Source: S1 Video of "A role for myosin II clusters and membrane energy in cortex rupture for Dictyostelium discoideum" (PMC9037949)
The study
The authors film Dictyostelium discoideum cells moving by chemotaxis towards cAMP while squeezed under a layer of agarose, a condition in which they make blebs (rounded, pressure-driven protrusions that start where the membrane separates from the actin cortex beneath it). They combine microscopy, automatic bleb detection and a membrane energy model to study how blebs start.

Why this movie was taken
It shows the cell used for a figure following two cortex proteins at a bleb site. The cell is from the Ax2 strain, starved to become responsive to cAMP, under 0.7% agarose. The same cell appears in three panels: left, myosin-GFP (green, myosin II); middle, LifeAct-RFP (red, F-actin); right, the two merged. The membrane itself is not labelled, and no brightfield panel is shown. Spinning disk confocal; the methods give one frame every 2.14 s for this type of recording. There are 14 frames and no printed clock. The direction of the cAMP source is not marked. Scale bar 5 µm.

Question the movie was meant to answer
How are myosin II and F-actin distributed at the cell edge, and does either signal change over time where a bleb develops?

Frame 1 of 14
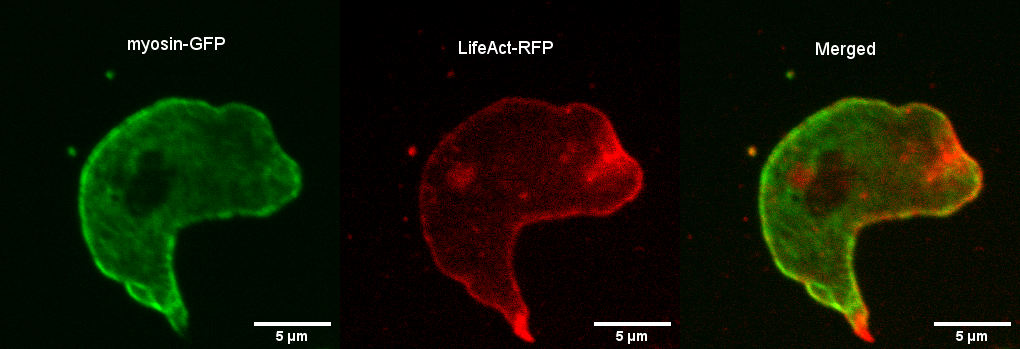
This Ax2 cell is polarised and ready to move, with a thin cortex of F-actin and myosin II lying beneath its plasma membrane and tied to it by linker proteins. Myosin II pulls on the actin meshwork and raises pressure in the cytoplasm. Where the membrane tears from the cortex, fluid pushes it out as a bleb, leaving the old cortex behind as an actin scar that disassembles while a new cortex assembles under the bare membrane. Squeezing under agarose is known to favour this over actin-driven pseudopods. The movie asks whether either protein changes locally where a bleb develops.

At present both proteins line nearly the whole edge, but in different proportions. Myosin II is strong along the convex flank and toward the tapering end, probably the uropod, whose tip is rich in LifeAct. LifeAct is brightest at the opposite, blunt end, probably the front, where F-actin lines the rim and a band runs inward from it. That band could be a scar from an earlier bleb or pseudopod actin; one frame cannot decide. The myosin-poor hollow in the cell body is probably the nucleus or a vacuole. With the membrane unlabelled, a fresh bleb would show only as faint cytoplasmic signal beyond the cortical line, and none is clear yet.

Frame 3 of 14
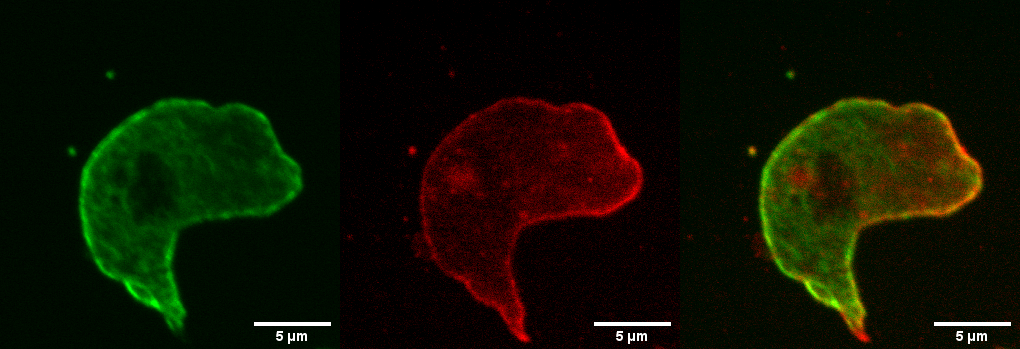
The cell takes apart the inner actin band at its probable front and, at the same time, starts its first bleb on the rear flank. Within about 4 s the LifeAct excess in the band running inward from the notch beside the blunt cap falls by more than half, mostly in the first 2 s. The F-actin rim around the cap stays bright, so bleaching cannot explain the loss. The speed and the position at the base of a rounded cap favour a scar left by an earlier bleb, but pseudopod actin turning over or leaving the focal plane remains possible.

By the end a faint dome, about 1 µm high, lies outside the flank cortex. LifeAct fills it at roughly cytoplasmic level with no distinct rim, and myosin-GFP is barely detectable. Cytoplasm has therefore probably just entered detached membrane. Both proteins still run unbroken across its base and showed no gap there in the two earlier frames. LifeAct also dims at the uropod tip, and the rest of the outline barely moves.

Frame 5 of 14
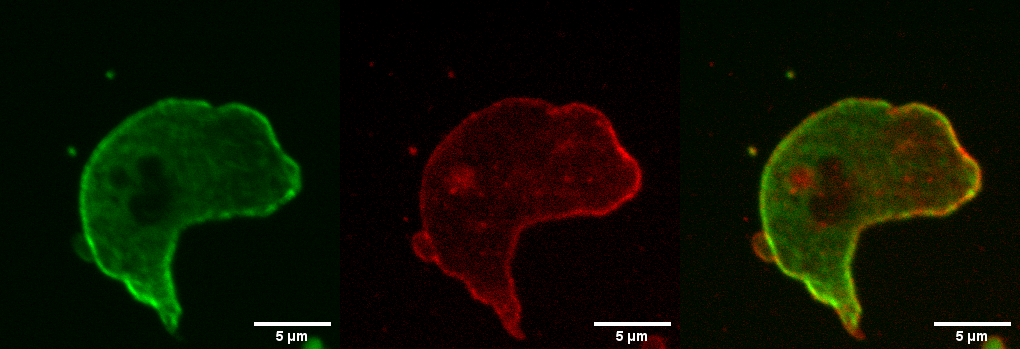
The cell is laying a new actin cortex under the flank bleb near the uropod. The bleb, about 2 µm wide and 1 µm high, hardly grows over these 4 s. It holds LifeAct and myosin-GFP as a fill at mid-interval, then LifeAct concentrates along its rim while myosin there stays weak. F-actin is therefore probably rebuilding the cortex before much myosin arrives, which would help hold the membrane where it stopped.

The old cortex stays under the bleb. LifeAct still lines the base, and myosin II on it is brightening rather than breaking up. A local rupture is therefore not evident, which fits membrane peeling off an intact cortex. With no membrane label, a bulge rising from another focal plane remains possible.

Beside the uropod, a myosin-lined loop present since the start closes as its inner line fades. LifeAct ran mainly along its outer edge, so it may be an older bleb losing the last of its original cortex, although a fold is possible. The front holds its shape and F-actin rim, so pressure is apparently being released at the rear flank.

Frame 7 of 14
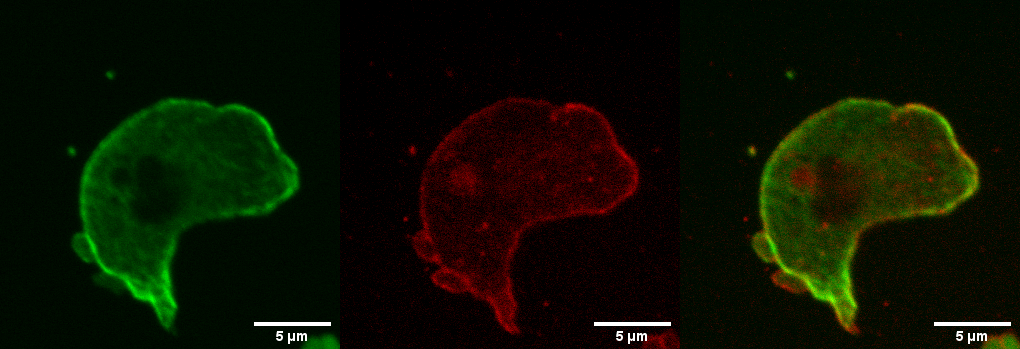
The cell has made a second bleb on the same flank, between the first bleb and the uropod. It expanded to a low cap about 2 µm wide in under about 2 s, then stopped growing. LifeAct already outlines its rim when it is first visible and also marks its base, while myosin-GFP inside it stays faint. New F-actin is probably stiffening the bare membrane while the old cortex persists beneath as a scar.

The older bleb shows the next step: it keeps its size while myosin-GFP, weak there at frame 5, now traces its rim. Actin therefore seems to rebuild the cortex first, with myosin II joining seconds later. Myosin also remains strong on the old cortex under it.

The second site showed no myosin or lasting actin gap beforehand, so linker failure under pressure remains plausible, but tethers and pressure are not visible here.

Elsewhere the cell redistributes myosin II. The cortical myosin line in the concave bend, opposite the blebs, drops by roughly a third within these 4 s and the convex back also dims, more than whole-cell fading, while the uropod brightens.

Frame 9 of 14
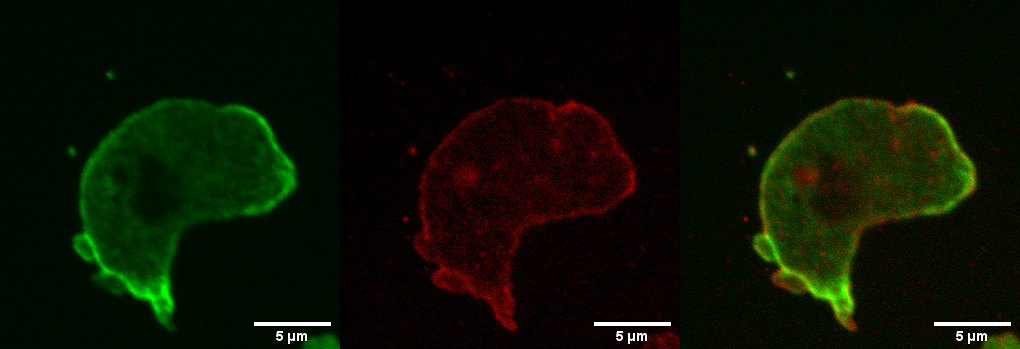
The cell is swapping cortex at its first flank bleb, clearing old F-actin from the base while adding myosin II to the new rim. LifeAct across that base drops to the level of the bleb's interior by the end, about 13 s after the bleb appeared, while its rim stays labelled. Other work describes actin scars dissipating over a few tens of seconds (PMC7007555).

Myosin does not leave with the actin: it stays on the old line, at its brightest so far, while also strengthening on the rim. It may be held by remaining filaments that LifeAct shows poorly, or may be contracting the scar as it is dismantled. The younger bleb still has LifeAct on both rim and base, and gains only a dim myosin outline by the end, again after actin. Neither bleb has clearly shrunk.

Myosin II keeps thinning along the convex back and no longer forms a distinct line in the concave bend, but it concentrates at the front tip and uropod. At the shallow notch where the front cap meets the back, a small LifeAct-rich bump with little myosin appears; it could be a bleb or an actin-driven protrusion.

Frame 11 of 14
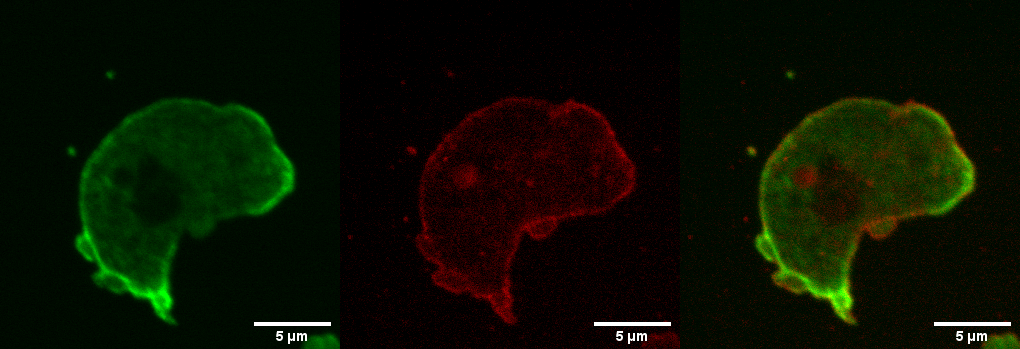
The cell has made a third bleb, this time in the concave bend opposite the flank blebs. The bend is smooth at frame 9; about 2 s later a faint LifeAct bulge lies beyond its intact actin line, and by frame 11 LifeAct outlines a cap about 2 µm wide and still marks the base. Myosin-GFP is nearly absent from the bulge at first, then only fills it.

Unlike the flank sites, this cortex had lost about half its myosin II over the previous 10 s, while LifeAct there fell only about as much as in the whole cell. Thinned motors could weaken the cortex or its attachment, but the loss extends well beyond the bleb, so it cannot by itself set the site. Membrane tension at concave edges is thought to aid detachment, although blebs are usually not seen in concavities flanking the uropod (PMC5532237).

The older flank bleb retracts by about a fifth in height behind its myosin rim. The younger one gains a clearer myosin rim as its base LifeAct fades, repeating the order of the first. The front bump flattens by the end, so its nature stays unclear, and myosin remains concentrated around the front tip.

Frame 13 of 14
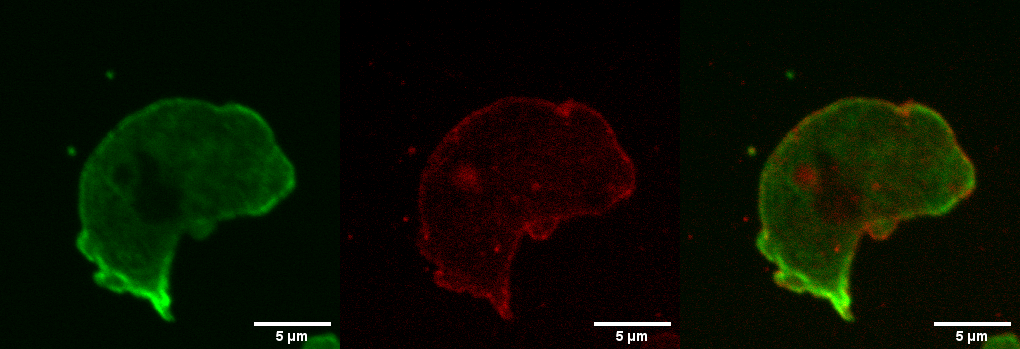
The cell is removing the last of the old cortex under its first flank bleb. The bleb is still a closed myosin-rimmed loop about 2 s into the interval, but by its end the myosin line across the base has faded toward cytoplasmic level while the outer rim stays bright. The loop therefore opens into the cell body, and the new cortex becomes the cell edge. LifeAct left that base several seconds earlier, so myosin II outlasts F-actin on the old cortex. The bleb lowers only slightly more, and the younger one hardly changes size as its myosin rim strengthens.

The concave-bend bleb keeps its LifeAct rim while LifeAct at its base weakens, an early loss of the scar. Its myosin-GFP is mostly a fill, with a first trace on the old base and no clear rim about 6 s after it appeared. The flank blebs also lacked a clear rim at that age.

The front tip loses cortical myosin II while its LifeAct rim persists and the uropod keeps brightening, so uniform bleaching is an unlikely cause. The new LifeAct-positive, myosin-poor spot just inside the tip is probably a vesicle.

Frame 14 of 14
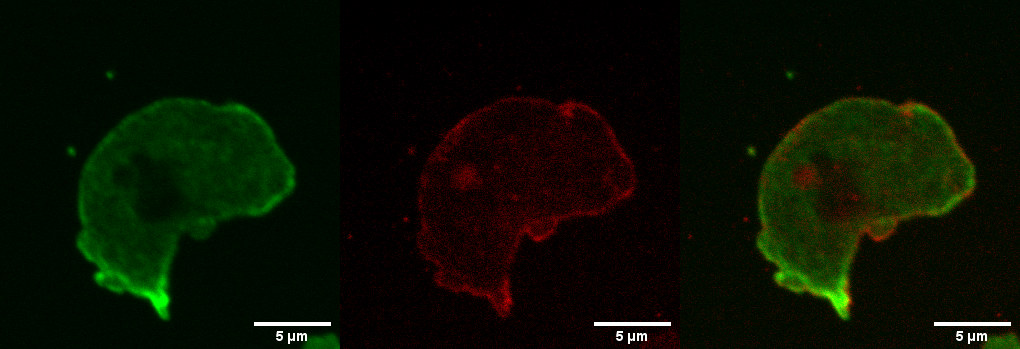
The cell continues the cortex swap at its concave-bend bleb. LifeAct concentrates along the rim, while the line across the base stays weak for a second frame, supporting slow disassembly of the old cortex after the new one has formed. Myosin II now gathers on that old base rather than on the rim, echoing the flank blebs, where myosin stayed on the scar as F-actin left. The bleb holds its size about 8 s after it appeared without a clear myosin rim, so actin alone is probably enough to stop expansion.

The older flank bleb has lost the myosin line across its base and is now a low bulge bounded by the new cortex. The younger one keeps its myosin rim and a myosin-lined base. No new bleb appears.

Just inside the front tip, the LifeAct spot gives way to a faint arc, perhaps a vesicle coat or remodelled cortex. Myosin at the tip dims further but still forms a thin line.

Overall, F-actin precedes myosin II on new rims and leaves the old cortex before it. Neither protein gapped before the flank blebs; myosin had thinned broadly before the concave one.

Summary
This confined Ax2 cell carries a contractile actin-myosin cortex and makes three blebs, probably releasing cytoplasmic pressure. It dismantles an inner F-actin band at its probable front in about 4 s, possibly an old bleb scar. Blebs appear on the rear flank by about 4 s, nearer the uropod by about 11 s, and in the concave bend by about 19 s. Each is about 2 µm wide and 1 µm high and reaches nearly full size within one or two 2 s frames, while the original cortex still lines its base. LifeAct marks the new rim first; myosin II joins the flank rims several seconds later. F-actin then leaves the old base, by about 17 s at the first bleb, but myosin stays there until about 26-28 s. The first bleb retracts by roughly a quarter. Meanwhile myosin II thins along the back and concave bend, rises and falls at the front, and concentrates in the uropod. The uropod tip moves about 2 µm toward the body and the front draws back about 0.4 µm, so these blebs bring no forward movement.

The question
Largely answered for this cell. F-actin lines nearly the whole edge, strongest at the front and uropod tip early on. Myosin II is strongest on the convex flank and later the uropod. Neither flank site shows a gap or lasting loss in either protein beforehand (frames 1-2 and 1-5). The concave site loses about half its cortical myosin II between frames 5 and 10, while LifeAct falls no more than in the whole cell; this loss is much wider than the bleb and also affects edges that do not bleb. Clear local changes come afterwards: LifeAct on the new rim (frames 5, 6, 11), myosin II on the flank rims (frames 7-12), then loss of LifeAct (first bleb by frame 9, second from about frame 9, third from frame 13) and later of myosin (first bleb, frames 12-14) from the old base. Sampling every 2 s, fading LifeAct, three blebs and an unlabelled membrane could hide a brief change before detachment.

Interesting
1. Myosin II stays on, and even brightens along, the old cortex under the first bleb while LifeAct disappears from it, outlasting it by about 9 s; it also gathers on the concave bleb's base as LifeAct weakens. Motors may contract the scar as it breaks down, or sit on filaments that LifeAct shows poorly. Fairly sure of the order, unsure of the cause. Test: a second F-actin reporter and bleach recovery of myosin on scars.

2. Cortical myosin thins in the concave bend before the third bleb, but also along the convex back, where none forms. Low motor density may permit detachment and concave shape may choose the site; modelling supports a role for concavity, yet concavities beside the uropod usually do not bleb (PMC5532237). Sure of the thinning, unsure of its role. Test: myosin and curvature before many blebs, compared with matched non-blebbing edge.

3. The uropod tip changes from LifeAct-rich (frame 1) to myosin-rich (frame 14) as it draws in. Compaction could raise the pressure that drives blebs. Moderately sure of the change, partly confounded by LifeAct fading; the link is a guess. Test: correlate tail shortening with bleb timing, with and without blebbistatin.

4. A myosin-lined loop beside the uropod in frame 1, with LifeAct mainly on its outer edge, closes by frame 5. It resembles the first bleb late in its life, so this flank may bleb repeatedly. Moderate to low confidence, as a fold is possible. Test: longer recordings with a membrane marker.

